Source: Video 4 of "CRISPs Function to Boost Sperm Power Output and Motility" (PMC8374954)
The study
The authors film sperm from mice lacking the cysteine-rich secretory proteins CRISP1, CRISP2, CRISP4, or both CRISP1 and CRISP4, and from wild-type controls, and measure how the tail (flagellum) beats.

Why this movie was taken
It is the wild-type control from the Crisp1/4 colony (C57BL/6J × C57BL/6N background). It shows one sperm from the cauda epididymis of an adult male, in modified TYH medium with BSA, its head stuck to a glass slide and its tail free to beat. Single-panel dark-field microscopy, 20x objective, room temperature (25°C), within 10–15 min of collection; no fluorescent marker, brightness is scattered light. Recorded at 400 frames per second; the first 1,000 frames of each recording were analysed. This file has 1,000 frames but only about 496 distinct ones, so its true time per frame is unsure. No clock or scale bar; the paper gives mouse sperm length as about 110 µm.

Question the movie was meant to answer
How does the tail of a control sperm move, in shape, amplitude along its length, rate and regularity, for comparison with other genotypes?

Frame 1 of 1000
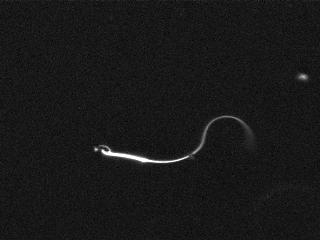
This is one mature mouse sperm, a cell built around a motor-driven tail. The hooked head is stuck to the glass, so the flagellum bends against a fixed base instead of swimming. The thick, strongly scattering stretch behind the head is the midpiece, where mitochondria wrap the axoneme and its large outer dense fibres. It ends at an abrupt step about a fifth of the way down the tail, a quarter of the way along the whole cell, probably at the annulus. If the cell is 110 µm long, the midpiece is about 22 µm. The thinner principal piece continues from there, tapering toward the end piece.

From other work, dynein arms powered by ATP slide the axonemal doublets, and alternating activity on opposite sides turns sliding into bends that travel tipward. Bicarbonate, cAMP and calcium tune this beat. Sperm acquire CRISP1 and CRISP4 in the epididymis, where CRISP1 can inhibit the calcium channel CatSper and CRISP4 the channel TRPM8 (PMC6277452), so losing them could alter the waveform. This wild-type cell supplies the reference.

The tail is now caught with two opposite bends, a shallow one just beyond the midpiece and a tighter one distally, while the midpiece stays nearly straight. That fits a stiff base and a flexible distal tail. The smeared tip suggests fast motion, though defocus could contribute. One frame cannot show wave direction or rate.

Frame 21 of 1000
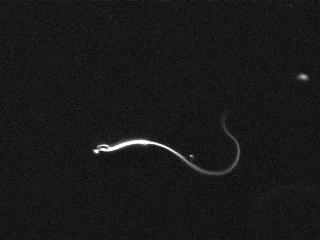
The flagellum is passing bends from base to tip, which settles the wave direction the first frame could not show. The bend that sat just beyond the midpiece has moved distally by roughly a quarter of the cell's length and tightened into a deep curve. The opposite bend ahead of it has nearly run off the end, swinging the tip back toward the head.

Behind them the midpiece, at first nearly straight, has arched steadily into a new bend of opposite sign, so my earlier picture of a stiff base was too strong: it bends, but more gently than the distal tail. Starting a fresh bend while older ones travel points to active dynein sliding that has probably switched to the opposing doublets, rather than passive recoil. The tightening probably reflects the outer dense fibres thinning along the principal piece, making it easier to bend.

The head stays anchored, with the neck pivoting against it. One full beat is not yet complete.

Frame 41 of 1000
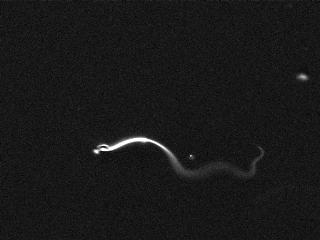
The flagellum is now carrying more, shorter bends, because its principal piece has developed a second wave while the midpiece holds its arch. The deep distal bend keeps running tipward, tightening and shrinking as the tip unfolds away from the head. Behind it, a crest and then a new trough appear in the mid-principal piece and grow within a few frames. The midpiece arch deepens slightly but does not reverse, so this beat is still incomplete.

The extra bends may not be purely intrinsic. The tail sweeps onto a small fixed particle, kinks there and clears it as the new trough deepens. Contact may have held that segment and reset local curvature, since dynein activity is thought to respond to bending load; overlap in projection, with bends arising on their own, is also possible. I would not take this interval as the typical wild-type waveform.

The mid-principal piece broadens and dims while the tip stays sharp, suggesting that it is leaving the focal plane, so the beat is probably three-dimensional.

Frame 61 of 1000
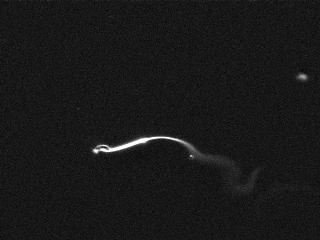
The flagellum is propagating its bends unevenly: the distal wave keeps running while the proximal bend stalls and then moves on. The mid-principal-piece trough travels tipward by roughly another quarter of the cell's length, close to its earlier pace, and sharpens. Meanwhile the arch at the end of the midpiece barely shifts while the tail, now sweeping back, rests at the particle and forms a new shoulder there. Once that segment passes to the other side, the arch advances quickly into the proximal principal piece and the midpiece straightens.

This second kink at the same spot, with a hold and release, strengthens the case for contact, though an intrinsic pause remains possible. The distal wave's persistence suggests that dynein along the principal piece can sustain a bend locally while propagation behind it is delayed.

The base has now formed an arch, held it for more than 30 file frames and begun to release it, so probably well over half a beat has passed, with the hold taking a large share; contact may have prolonged it. The tip has now blurred too, consistent with out-of-plane motion.

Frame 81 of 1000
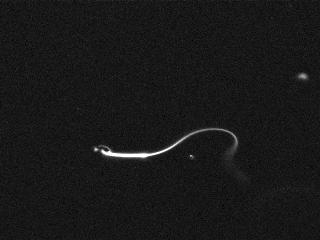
The flagellum has now come round to nearly the shape it started with, almost completing one beat. The arch just beyond the midpiece runs tipward by about a fifth of the cell's length, moving fastest at first and steepening on its leading side. Behind it the midpiece curves the opposite way, then straightens as that curvature passes into the proximal principal piece. This second reversal at the base suggests that dynein-driven sliding has switched back to the first side.

The cycle spans roughly 85 file frames, or a little under 5 beats per second if each file frame is a true 400-per-second frame. The frames are not doubled in this stretch as far as it can be sampled. In sibling films from the study, 400 frames per second gives beats faster than their stated rates, so the true rate here could be lower, not higher. Contact may also have lengthened the cycle, so this is not a clean control rate. The tail has now lifted clear of the particle, and the arch travels without a kink, as expected if contact caused the earlier hold.

The old distal hook has run off the tip. The defocused stretch begins farther tipward as the arch advances, suggesting that out-of-plane bending travels with the wave.

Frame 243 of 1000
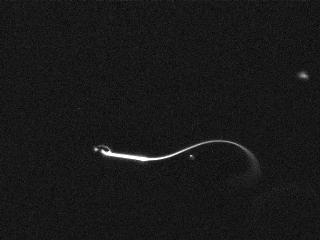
The sperm is sustaining a regular beat: about two cycles later, the midpiece and proximal principal piece are back near the same shape, and each cycle takes about 80 file frames. A repeatable base suggests that dynein switching and the energy supply are stable over this interval. The distal tail repeats less exactly; a crest that began the latest cycle flattened ends it rounded. Sweep increases along the tail, with the midpiece end swinging far less than the mid-principal piece.

The base arches one way and returns at similar speeds, about 20 file frames each way, with a hold of about 20 between them in the first of these beats. During that hold the distal trough keeps running tipward, so the motors beyond the midpiece do not pause with the base. The apparent standstill of the whole tail in the latest arch, at about frames 199–213, cannot be read as physiology: the tail's shape jumps just before it and identical images then repeat, so the file's timing is faulty there and that hold's true length is unknown. The tail bends across the particle as the return begins, so contact could still shape this stroke.

The principal piece again defocuses on the arched side while the midpiece stays sharp, suggesting that out-of-plane bending belongs to each beat.

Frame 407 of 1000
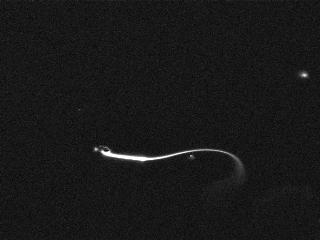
The sperm keeps the same beat after about two more cycles, at roughly 82 to 86 file frames each, with a small phase lag, so the motor shows no clear sign of running down.

The basal cycle is lopsided: the midpiece arches strongly one way, by about 30°, but curves only about 11° the opposite way before reversing. Dynein sliding may be biased toward one set of doublets, which calcium can promote in mouse sperm, though the fixed head could add asymmetry.

The midpiece again dwells when fully arched, for about 25 to 30 file frames, while the distal trough flattens and runs tipward and new bends form behind it. The principal piece therefore probably sustains bending while the base waits to switch. In the latest cycle these extra bends start with the tail clear of the particle in projection, if only by a few micrometres, so I now favour an intrinsic origin over contact. The return stroke is fast, and the arched side defocuses again.

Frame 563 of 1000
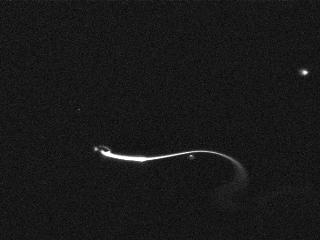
The sperm keeps its lopsided beat for two more cycles, with no clear change in sweep. The tail now sits at almost the same point in its cycle as at frame 407, so each beat takes about 78 file frames, slightly quicker than the two before. The motor is therefore not slowing.

The asymmetry is also one of timing. The midpiece arches and holds for roughly 25 to 30 file frames, then reverses within about 15 to 20, and the opposite curvature is shallow but clear. Dynein sliding may persist longer on one side before switching, with the fixed head perhaps contributing.

During the hold, the distal trough runs tipward and a new shoulder and trough form behind it, so the extra wave recurs. The shoulder arises close to the particle, so contact remains possible. Yet the tail later crosses the particle smoothly, showing no visible arrest, which still favours an intrinsic origin. The principal piece again defocuses during the hold, supporting a repeated out-of-plane component.

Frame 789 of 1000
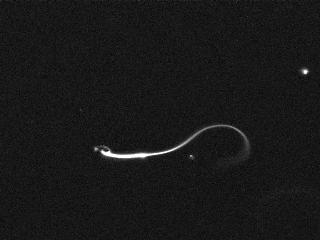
The sperm starts a stroke, fails to complete it and tries again, so its rhythm is broken. After one ordinary arch, the midpiece takes its opposite curve, and by about frame 645 this bend has begun to enter the principal piece, which meets the particle with a shoulder there. In earlier cycles the tail crossed at this point. Now it stops and lifts back off, and the opposite curve returns to the midpiece, deepening to about 32° against 11–19° before, while the head and neck pivot slightly. A new crest still runs tipward from beside the particle. Only at about frame 690 does the base let go, and the tail crosses. Contact may have blocked the stroke while dynein on one side stayed active; a failed switch or loosened head attachment is also possible.

The next beat is strong but takes about 100 file frames, against about 80 before. The midpiece holds its arch for about 40 frames and reverses within about 20. During the hold the proximal principal piece bends steeply, straightens with a sharp corner at the particle, then steepens again before the arch runs tipward. The corner supports contact, with load perhaps delaying the dynein switch, although the steep bend began with the tail clear in projection. With sweep undiminished, failing energy supply seems an unlikely cause of the delay.

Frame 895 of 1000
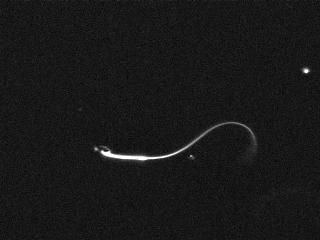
The sperm is still beating strongly but switching later: this is a second lengthened cycle, so the slow beat at frame 789 was not a one-off. The base returns to its frame-789 shape only after slightly more than 100 file frames, against about 80 early on, so the earlier period no longer describes the whole recording.

The delay lies mainly in the hold. The midpiece stays arched for about 45 frames, then reverses within about 20 to 25. Dynein sliding itself therefore does not look weaker; the switch to the opposing doublets probably comes late.

The principal piece lies across the particle for about 20 frames as the arch builds, lifts back off, then crosses again. During the hold it bends steeply past the particle, straightens back to a corner on it, then steepens before the arch runs tipward. This recurrence fits contact load delaying the switch, although an intrinsic short-wave rhythm in the distal tail remains possible. The arched side defocuses again, then sharpens on the return.

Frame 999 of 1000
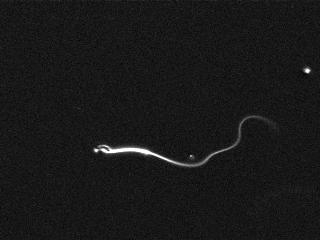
The sperm shortens its beat again, so the delay seen at frames 789 and 895 is at least partly relieved. The midpiece and proximal principal piece return to nearly the same shape after about 92 to 96 file frames, against about 104 before, still longer than the early 80. The midpiece arches, holds for about 30 frames instead of 45, then reverses within about 20 as usual.

The principal piece lies across the particle for over 30 frames as the arch builds, bending only slightly there, then passes it once and steepens, with no visible straightening back to a corner. Overlap with the particle alone therefore does not set the length of the hold. The shorter hold without that extra bending suggests the two are linked: distal bending or load may delay the basal dynein switch, though one cycle cannot show which is cause.

The distal tail does not repeat. It ends with an extra short bend, foreshadowed by a faint shoulder while the tail was clear of the particle in projection, so it is probably partly intrinsic.

This control thus keeps a strong, lopsided base-to-tip wave to the end, with an imperfectly regular rhythm; uncertain frame timing and possible contact limit it as a rate reference.

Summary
This sperm runs a self-sustaining flagellar oscillator. From other work, ATP-powered dynein slides axonemal doublets, and alternating activity on opposite sides makes bends. Here the bends start near the anchored base and run tipward, with sweep growing along the tail. The midpiece bends gently; the principal piece bends tightly and often carries extra short waves. The beat is lopsided: the midpiece arches by about 30° and holds, then usually reverses within about 20 frames into a shallower opposite curve of about 11–19°.

There are about eleven cycles. Through about frame 570 each takes 76–86 file frames. At about frames 630–690 a stroke is aborted: the bend starts toward the principal piece, the tail meets the particle and backs off, and the base falls into an unusually deep opposite curve before trying again. The next beats take about 100 and 104 frames, then about 95. The whole file lasts about 2.5 s if played at 400 frames per second. Repeated images were found only around frames 203–213, just after a jump, so the tail's standstill there is a fault of the file.

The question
Partly answered. Shape and the relative amplitude profile are clear: a base-to-tip wave, asymmetric at the base, with modest midpiece swing and much larger distal sweep (frames 1, 61, 243). The blurred, probably out-of-plane distal tail and missing scale bar prevent exact amplitudes; out-of-plane waves are known in tethered mouse sperm (PMC6023239). Rate is uncertain: 80 frames per beat means about 5 per second at 400 frames per second. Sibling films counted that way come out faster than their stated rates, so it could be lower; nothing supports 10. In file frames this control beats at less than half the rate of the Crisp1 and Crisp4 wild-type films (about 37–38 per beat), and more slowly than the Crisp4 and Crisp1/4 knockout films (about 41 and 53). Regularity is good through about frame 570, then broken by the aborted stroke and slower cycles, with partial recovery by 999. One tethered cell, possibly touching a particle, cannot define the wild-type range or show CRISP function.

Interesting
1. In the aborted stroke (about 630–690) the opposite curve returns from the principal piece into the midpiece and deepens to about 32°, while head and neck pivot. Contact is a good candidate, because the tail stops at the particle; a calcium change, a failed dynein switch or loosened head attachment could also do it. I am sure of the event, not its cause. Film calcium and waveform together in cells away from particles.

2. Before this event the base's whole swing drifts toward one side, both extremes shifting while the midpiece's own arch stays about the same, then returns after frame 690. Slow pivoting at the head attachment explains this better than weaker bending. I am fairly sure of the drift, less of its cause. Track midpiece curvature relative to the head axis.

3. The principal piece forms extra bends while the base dwells, suggesting partly independent distal dynein control. I am fairly sure they recur, but contact may shape them (frame 61). Compare particle-free cells, then touch the tail with a microprobe; three-dimensional imaging would separate true bends from projection.

